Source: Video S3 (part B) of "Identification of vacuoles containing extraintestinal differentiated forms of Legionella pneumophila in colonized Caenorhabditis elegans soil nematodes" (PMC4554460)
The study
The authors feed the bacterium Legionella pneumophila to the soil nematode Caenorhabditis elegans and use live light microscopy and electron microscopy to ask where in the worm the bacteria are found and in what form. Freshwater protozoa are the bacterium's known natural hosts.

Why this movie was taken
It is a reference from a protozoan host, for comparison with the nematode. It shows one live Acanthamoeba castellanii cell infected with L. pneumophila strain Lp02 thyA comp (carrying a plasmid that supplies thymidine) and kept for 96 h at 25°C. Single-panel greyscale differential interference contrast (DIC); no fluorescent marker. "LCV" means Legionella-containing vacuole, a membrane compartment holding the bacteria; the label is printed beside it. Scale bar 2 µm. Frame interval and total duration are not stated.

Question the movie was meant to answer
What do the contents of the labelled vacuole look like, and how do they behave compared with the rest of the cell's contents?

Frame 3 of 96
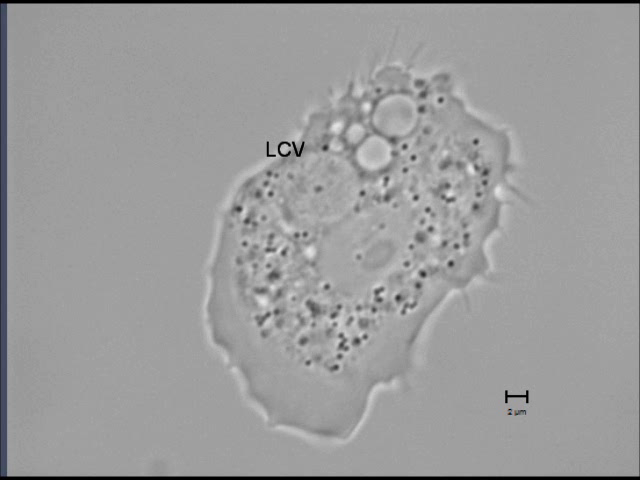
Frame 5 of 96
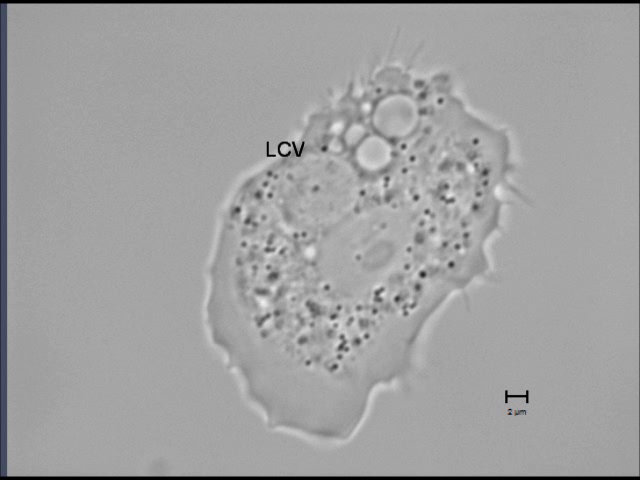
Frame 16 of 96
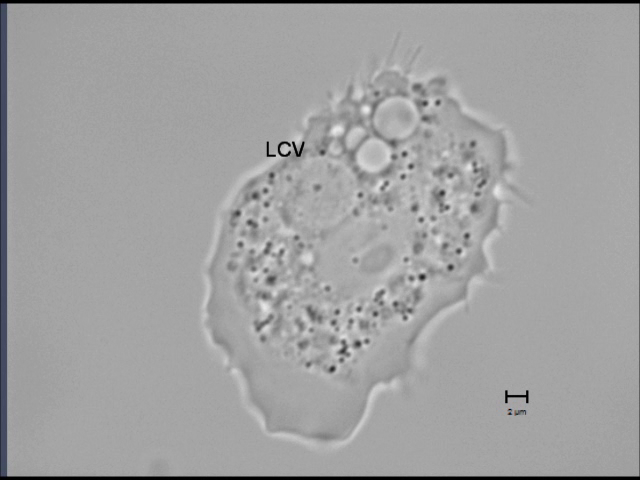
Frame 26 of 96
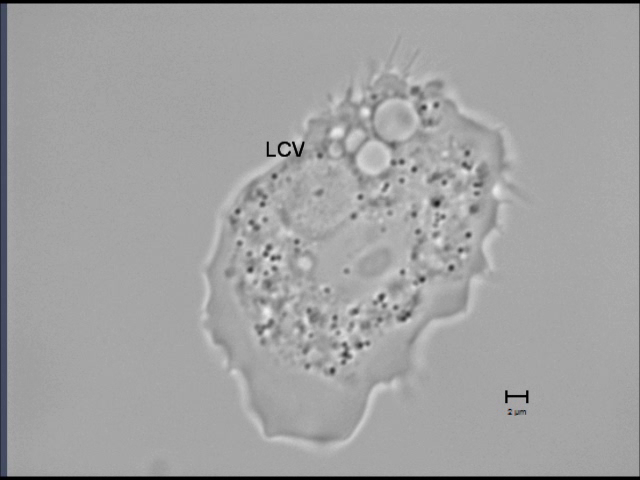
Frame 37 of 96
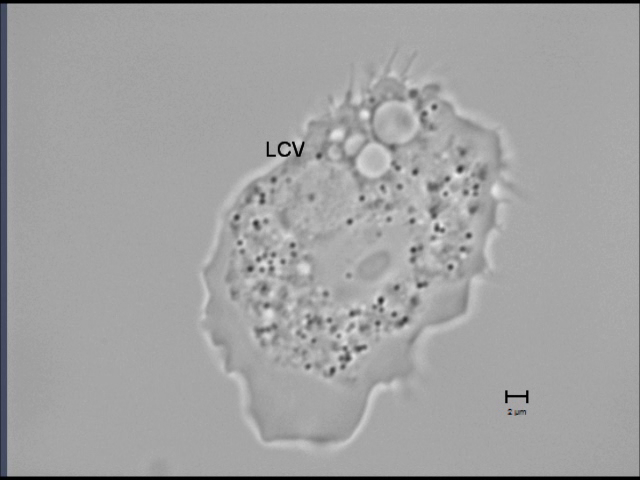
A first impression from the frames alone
The LCV contents stay in fast local motion throughout, with no swirl, swarm or lull. Seen: speckle turnover is faster than host granule turnover in every interval, and the clear vacuoles and nucleolus stay nearly unchanged. It neither fades nor builds up, and no common direction or rotation appears. Established: Legionella becomes flagellated late in infection, and swimming bacteria in small round compartments often circulate. Inference: sustained motion without circulation fits thermal jostling in a dilute lumen, or motility too crowded or too fast for this sampling. The weak texture makes noise part of the signal, although repeated images and the clear vacuole act as partial controls.

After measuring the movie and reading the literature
Bacteria in the vacuole jiggle, without obvious swirling
In the one infected amoeba filmed, the contents of the bacteria-filled vacuole reshuffled faster than the host granules in all 47 image-to-image steps measured and showed no clear swirl, but whether the bacteria swim or are only jostled was not tested.

What this movie cannot tell us comes first: whether the bacteria swim. The frame interval is not stated and there is no killed-bacteria or motor-mutant control. Everything below rests on one vacuole in one infected amoeba.

The vacuole is round, pale, about 7 µm across and full of fine speckle. The file holds 51 distinct images padded with near-duplicates. After following the vacuole as it drifts, its texture keeps a correlation of only 0.55 between successive images, against 0.88-0.94 in host endoplasm and 0.98 in the nucleolus and a clear vacuole. It was lower than each of five endoplasm regions in 47 of 47 intervals, with no significant trend.

Noise is the obvious worry, and faint regions such as background and nucleoplasm do decorrelate as well. But patches of matched contrast elsewhere in this cell, and in the uninfected cell of part A, hold 0.93; 0.1% and none of them fall below the vacuole's median. One correction to the first reader: part of the vacuole texture is long-lived, so 'faster than host' holds only at short lags.

No clear swirl is seen. Injected rotation of 40 degrees or more per interval would be plain at 20% of the signal, marginal at 10%. Two results go the other way: the outer ring sits at its chance limit, and a weak slow-rotation signal in the inner ring depended on where the centre was placed. Slow or undersampled rotation therefore stays open.

Fast turnover repeats in the arrowed S2 vacuole and clearly in 6 of 10 unidentified round structures in S5; two more are weaker and two do not stand out. It is absent from the one S1 vacuole of rods called nonmotile. The S2 gut lumen is also low, so the measure is not specific to vacuoles.

The cause is inferred. Decay with lag is diffusive or slower (exponent 0.59-0.90), while host granules give 1.24-1.76. The right half is slower than free diffusion would give, perhaps from persistent texture or crowding. Thermal jostling is sufficient if playback is near real time; swimmers that turn within one interval would look alike.

The source paper already tells viewers to note the faster motion and calls it motility. In the passages read it gives no measurement and no test against Brownian motion. Figure 2 and part A were opened; the other figures, whose captions do not mention this movie, were not. What is added is a measurement, its controls, and a caution that 'motile' has not been shown to mean swimming.

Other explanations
1. Active flagellar swimming, crowded or undersampled (about 0.35). For: 96 h is late infection, the paper calls these forms motile, and says the cyst form drops its flagellum only shortly after release. Against: no clear directed component or circulation. Not excluded; the missing tests are frame rate, motor mutant and killed bacteria.
2. Camera or compression noise as the main signal (about 0.05). For: low contrast, duplicates, codec; background and nucleoplasm also decorrelate. Against: contrast-matched patches in the infected and uninfected cells stay at 0.93; change is 4-6 times nucleoplasm; the low area has the vacuole's outline.
3. Cytoplasm moving above or below a passive pale compartment (about 0.06). For: some texture persists outside the vacuole's frame. Against: host motion decays more slowly at short lags and is superdiffusive.
4. Non-bacterial particles jostling in a digestive vacuole (about 0.04). For: no marker in this movie and single bacteria are not resolved. Against: the authors' label; the GFP vacuoles are in another host.

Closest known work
Nearest: PMC4554460 (the source, opened). Same movie, same faster-than-cytoplasm statement, called motility. What is left as new is only the measurement, the matched controls, and the diffusive-like decay with no clear swirl, in one vacuole.
PMC5840211 (review, opened by keyword): motility genes rise in the transmissive phase in amoebae; cites Rowbotham 1986 for expelled vesicles; no in-vacuole motion in the passages found.
PMC12282333 (same host, Lp02 background, opened by keyword): flagellar biosynthesis in the transmissive phase; no in-vacuole motion in the passages found.
PMC5955191 (not opened, search opening only): bacteria become motile in the transmissive phase.
PMC4038436 (not opened, search opening only): 'Brownian motion'-reminiscent motile micro-particles in banana cells; same ambiguity elsewhere.
From memory, untested: early amoeba work describing vacuoles full of moving legionellae.

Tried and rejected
First tracking gave the wrong vacuole drift, probably because its window included the fixed 'LCV' label; redone below the label. Raw 96-frame differences rejected because of near-duplicates. Nucleoplasm as sole control rejected because its own texture turns over; contrast-matched patches used. A slow inner-ring rotation was followed and left unresolved, not disproved. Synthetic rotation in a check used shuffled frames as background; replaced by direct injection. Five searches found no closer report (39 include one more on early amoeba work). My first report miscounted S5 and omitted the outer-ring limit, the quarter-by-quarter ring values and the departure from free diffusion; corrected here.

